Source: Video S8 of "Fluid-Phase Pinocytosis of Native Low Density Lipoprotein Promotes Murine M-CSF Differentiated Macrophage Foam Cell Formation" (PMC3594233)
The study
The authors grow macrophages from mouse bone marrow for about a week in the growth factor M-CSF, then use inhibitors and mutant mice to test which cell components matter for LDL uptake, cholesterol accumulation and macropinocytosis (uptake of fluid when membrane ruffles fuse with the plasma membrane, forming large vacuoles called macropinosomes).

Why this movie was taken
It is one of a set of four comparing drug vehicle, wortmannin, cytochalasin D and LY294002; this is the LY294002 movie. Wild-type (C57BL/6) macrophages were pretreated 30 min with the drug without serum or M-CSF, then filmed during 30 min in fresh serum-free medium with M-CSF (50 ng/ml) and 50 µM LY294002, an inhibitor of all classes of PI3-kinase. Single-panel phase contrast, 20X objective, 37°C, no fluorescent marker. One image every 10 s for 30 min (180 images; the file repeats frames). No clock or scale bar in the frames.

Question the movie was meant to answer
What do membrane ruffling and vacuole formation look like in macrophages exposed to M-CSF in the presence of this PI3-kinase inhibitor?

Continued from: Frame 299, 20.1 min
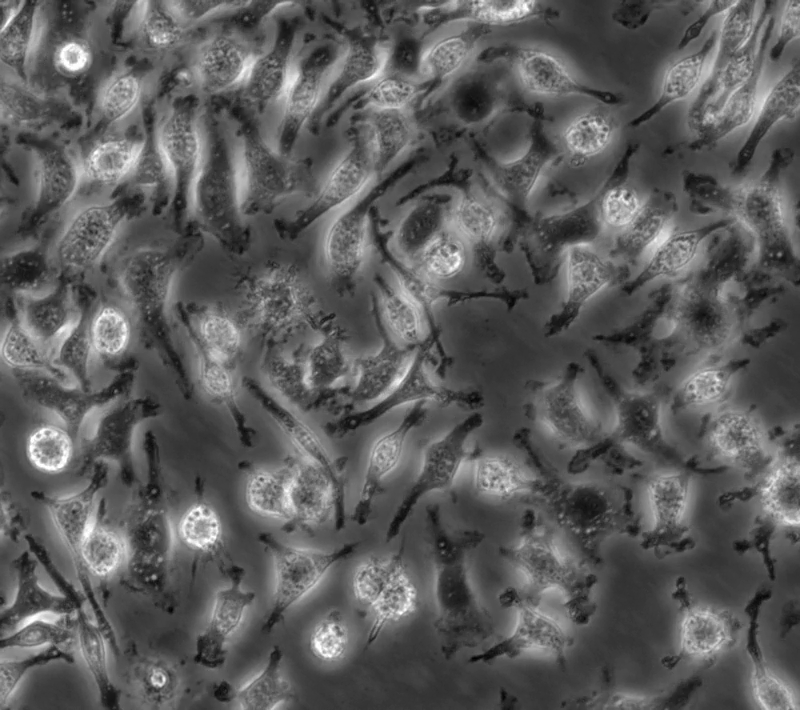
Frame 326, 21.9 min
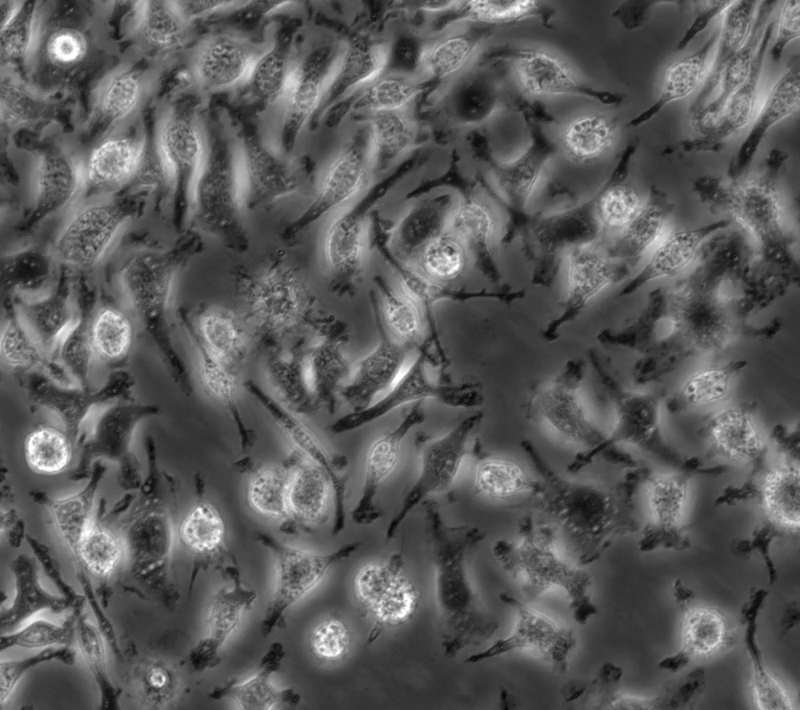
The macrophages are still contracting at some sites and protruding at others. At lower centre, the lumpy cell of the adjoining pair stays drawn in: its lower process, which had already shortened, retracts only slightly more and leaves a dense remnant below a compact, brighter body. This supports the earlier reading of actomyosin contraction with weakening adhesion. To the pair's upper right, a bright granular macrophage rounds from an angular to an oval outline by about 21.3 min, and fine halos appear around its edge.

Protrusion continues along the lower margin of the field, where one macrophage builds a dense, folded upper end and another extends a ruffled sheet, so late in the recording actin assembly still resists LY294002. The formerly contracted cell left of centre retains its radial spikes and lower-right folds but spreads little further, so its recovery is incomplete.

Beside the dark-centred cell on the right, the two pale profiles remain as bright as at the start and now look rounder. Stable brightness with a changing outline fits gaps bordered by moving folds. No ruffle is seen becoming a large vacuole.

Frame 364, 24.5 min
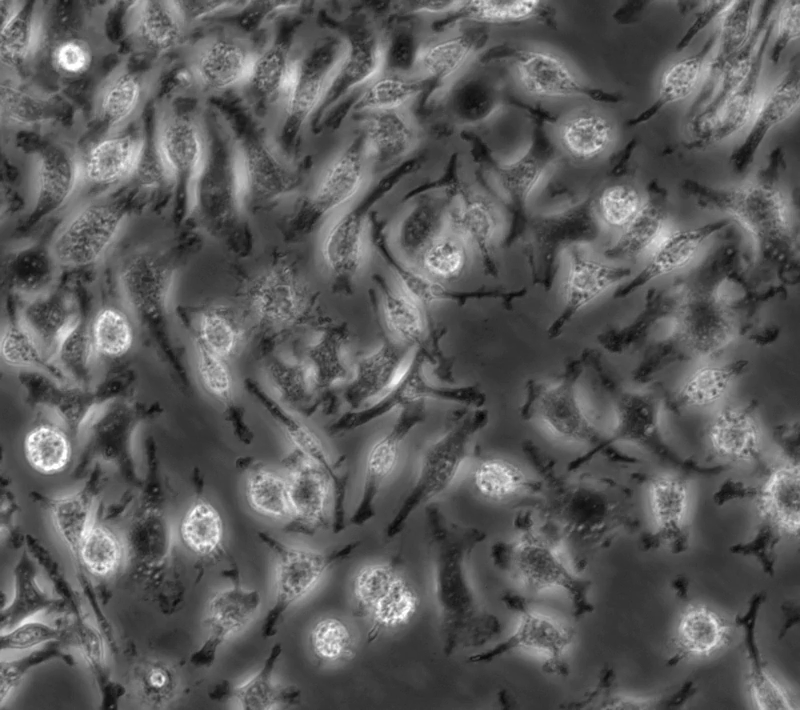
The macrophages are still rebuilding ruffles after more than 24 minutes in LY294002, so actin assembly at the edge shows no sign of running down. In the lower left, the long vesicle-containing cell re-forms a dense, folded lower end from about 23.6 min, where its previous ruffle had dissolved, and its small vesicles again stay small. Above and to its right, a slender macrophage thickens its lower process into a branched, dense foot by about 23.6 min. A granular neighbour below broadens from a narrow body into a flatter, irregular sheet from about 23.6 min.

Retraction continues alongside: the dark, flattened cell above loses most of its side process and its temporary lower knob. The lower-centre pair stays compact without contracting much further, while one of the adjoining rounded cells left of it darkens behind a ragged margin, probably re-spreading. The rounded, formerly drop-shaped cell in the lower left still carries its ring of small dark compartments, now about fifteen minutes after they appeared, so these persist even though no ruffle was seen to supply them.

Beside the dark-centred cell on the right, the pale profiles persist with changing outlines and unchanged brightness, which fits gaps better than vacuoles.

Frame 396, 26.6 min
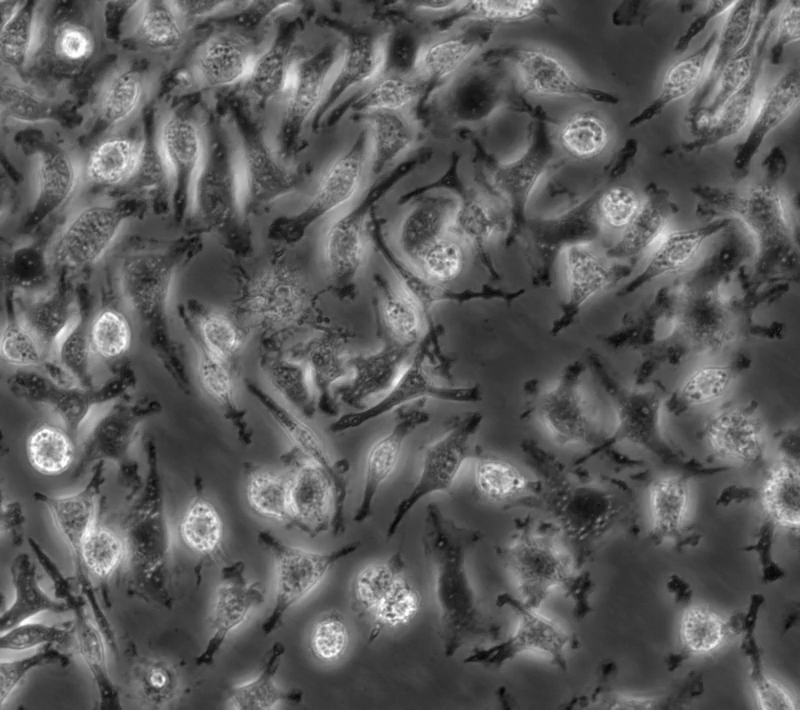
The macrophages are still folding ruffles into cup-like shapes late in LY294002, and one gives the clearest candidate cup yet. In the upper left, a spindle-shaped cell gathers the diffuse, branched end of its lower process into a compact club by about 25.9 min. The club shows a pale-centred, dense-rimmed loop at 26.3 to 26.4 min, which is mostly filled in by 26.6 min. The loop could have collapsed, folded over or sealed around a small vacuole. The only vesicle in the knob is a pinpoint bright one that was already beside the loop while it was open, so collapse seems likelier; in other macrophages, LY294002 lets ruffles round up and then fall back without sealing (PMC8355319).

Near the lower right, a granular macrophage loses its compact outline from about 25.6 min and spreads behind a ragged margin, while the cell below draws out into pointed processes. Just above them, a dark-centred flattened cell carries the cluster of small, phase-lucent vesicles that has surrounded its centre since the start, so it says nothing about new uptake.

By the other dark-centred cell, farther up, dark folds notch the rim of the upper pale profile without dimming it, as expected of an open gap rather than a sealed vacuole.

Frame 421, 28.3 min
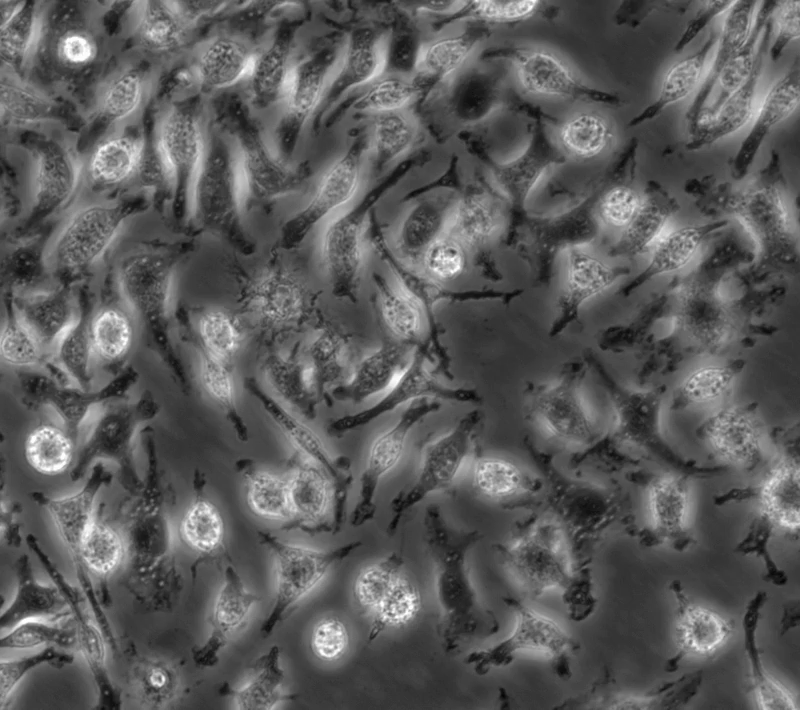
The macrophages are still cycling ruffles near the end of the recording, and the candidate cup behaves more like a reversible fold than a sealing macropinosome. The spindle-shaped cell's club opens into irregular folds by about 27.2 min, curls into another pale-centred loop by 28.0 min, then slims by 28.3 min with no large vacuole left behind. Actin probably reassembles at the same tip without stable cup closure, although phase contrast could miss small vesicles.

Near the lower right, a granular macrophage gathers its ragged margin into a dense, folded club from about 27.5 min. The dark-centred cell above it keeps its small vesicles, which blur slightly but neither grow nor disappear. A bright rounded cell farther right turns angular as its processes draw out into thin stalks with small dense ends.

Beside the other dark-centred cell, the upper pale profile again has a smoother, rounder outline. Its brightness has not changed, so the folds around it have moved rather than a vacuole having formed.

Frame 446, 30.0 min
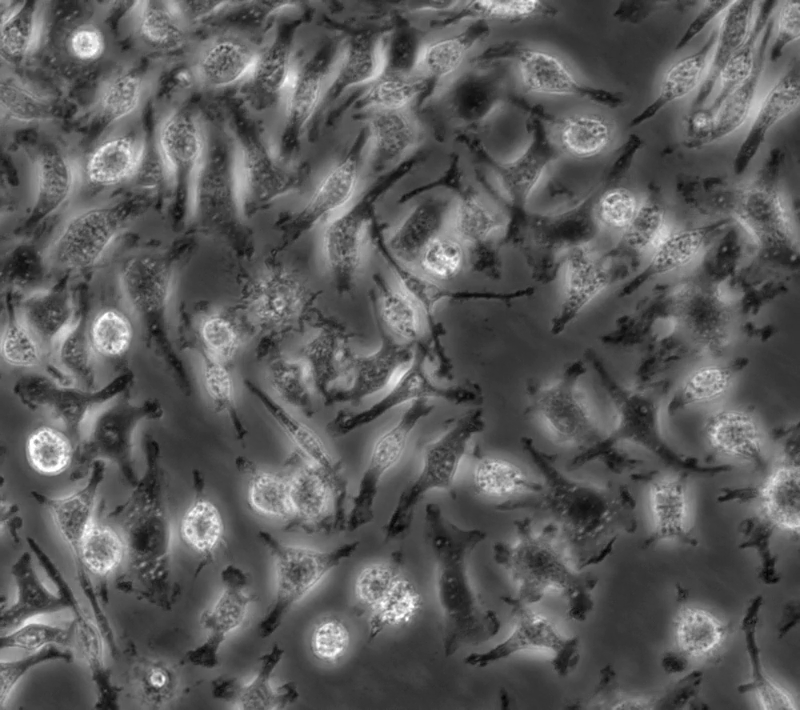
The macrophages end the recording still remodelling their edges, so 30 min with M-CSF and LY294002 has not stopped actin-driven protrusion. The upper-left spindle cell's dense lower tip loosens into thin, irregular fringes, again without leaving a large vacuole. In the lower left, a granular macrophage builds a dense knob on its upper end by 29.7 min. The formerly contracted cell left of centre extends darker, branched strands; their apparent lengthening favours active protrusion over retraction fibres alone.

Near the lower right, the granular macrophage's club shrinks while dense folds form around its darker body. The angular cell farther right rounds up and its upper process is reduced to a small, nearly isolated knob.

Beside the dark-centred cell, the upper pale profile is notched by folds but is as bright as at the start, which fits an enclosed gap better than a stable vacuole. Overall, ruffling persists while large phase-bright macropinosomes do not form; the round dark compartments in a few thick cells are the only vacuole-like change that lasts. In the vehicle movie of the same set, such bright vacuoles fill many cells. The contrast fits a block at cup closure, as LY294002 is known to cause in macrophages (PMC4310286), although nothing here reports sealing directly.

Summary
From other work, M-CSF drives membrane ruffling through Rac, Arp2/3 and PI3-kinase, and macropinosome formation additionally needs the cup to close. In LY294002, the macrophages kept building and dismantling ruffles throughout. Ruffles were active by 1.7 min, and they dissolved, moved along the edge or switched to the opposite end of a cell between 3.6 and 11.0 min. Most cell bodies stayed in place.

Curls and loops collapsed or reopened without leaving an obvious large vacuole, as in the spindle-shaped cell in the upper left at about 26.3 to 28.3 min. Small bright vesicles around nuclei were present from the start and stayed small. In a few thick, bright cells, notably the elliptical cell on the right and the drop-shaped cell in the lower left, small round dark compartments became distinct from about 7.5 to 9 min and persisted to the end.

Adhesion and contraction also changed. One flattened macrophage left of centre pulled in from about 9.6 to 12.5 min and partly re-spread from 15.4 min, with branched radial strands by 30.0 min. One cell of a lower-centre pair became compact and lumpy from about 18.9 min and had not recovered by the end.

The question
Macrophages given M-CSF and LY294002 still ruffle but do not fill with large vacuoles. Ruffling did not run down: about 28% of the dark, ruffle-rich area turned over per minute in every fifth of the recording, against about 34% with vehicle, 32% with wortmannin and 19% with cytochalasin D, where little such area remained.

Vacuoles differ far more. Counted by the same criterion, the vehicle field held about 57 bright round vesicles at a time, many large, and the LY294002 field about 4, close to the 2 or so seen without M-CSF. At the strictest contrast the numbers were about 20 for vehicle, 1 for wortmannin and 0.3 for LY294002. Impaired cup closure fits, and is what LY294002 does in macrophages elsewhere (PMC4310286, PMC8355319). These are single fields with different cell shapes and densities, the count cannot judge thick, bright cells, and phase contrast cannot show sealing. The pale profiles beside the dark-centred cell on the right kept the same brightness throughout while folds moved into and around them, so they are probably gaps.

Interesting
Reversible contraction: the flattened macrophage left of centre collapsed, then re-spread with branched radial strands (14.5, 21.9, 30.0 min). This may be a burst of Rho-driven actomyosin contraction. I am confident of the shape change in this one cell, not its cause. Tests: compare its frequency in vehicle, add a ROCK inhibitor, and image myosin and paxillin.

Ruffling without migration: most cells remodelled their tips while their bodies barely moved. Protrusion may be uncoupled from stable polarity, perhaps through low PIP3. I am fairly sure of the pattern, but 30 min may simply be too short. Tests: track cells for longer with a PIP3 reporter, with and without drug.

Compartments without cups: the round dark compartments in the elliptical and drop-shaped cells appear with no ruffle seen to supply them (14.5, 21.9, 30.0 min). They may be endosomes swollen by class III PI3-kinase inhibition, small macropinosomes, or older organelles revealed as a cell rounds. I am confident that they persist, but not of what they are, and other rounded cells showed no such gain. Tests: pulse with fluorescent dextran before and after the drug, label early endosomes, and use a class III-selective inhibitor.

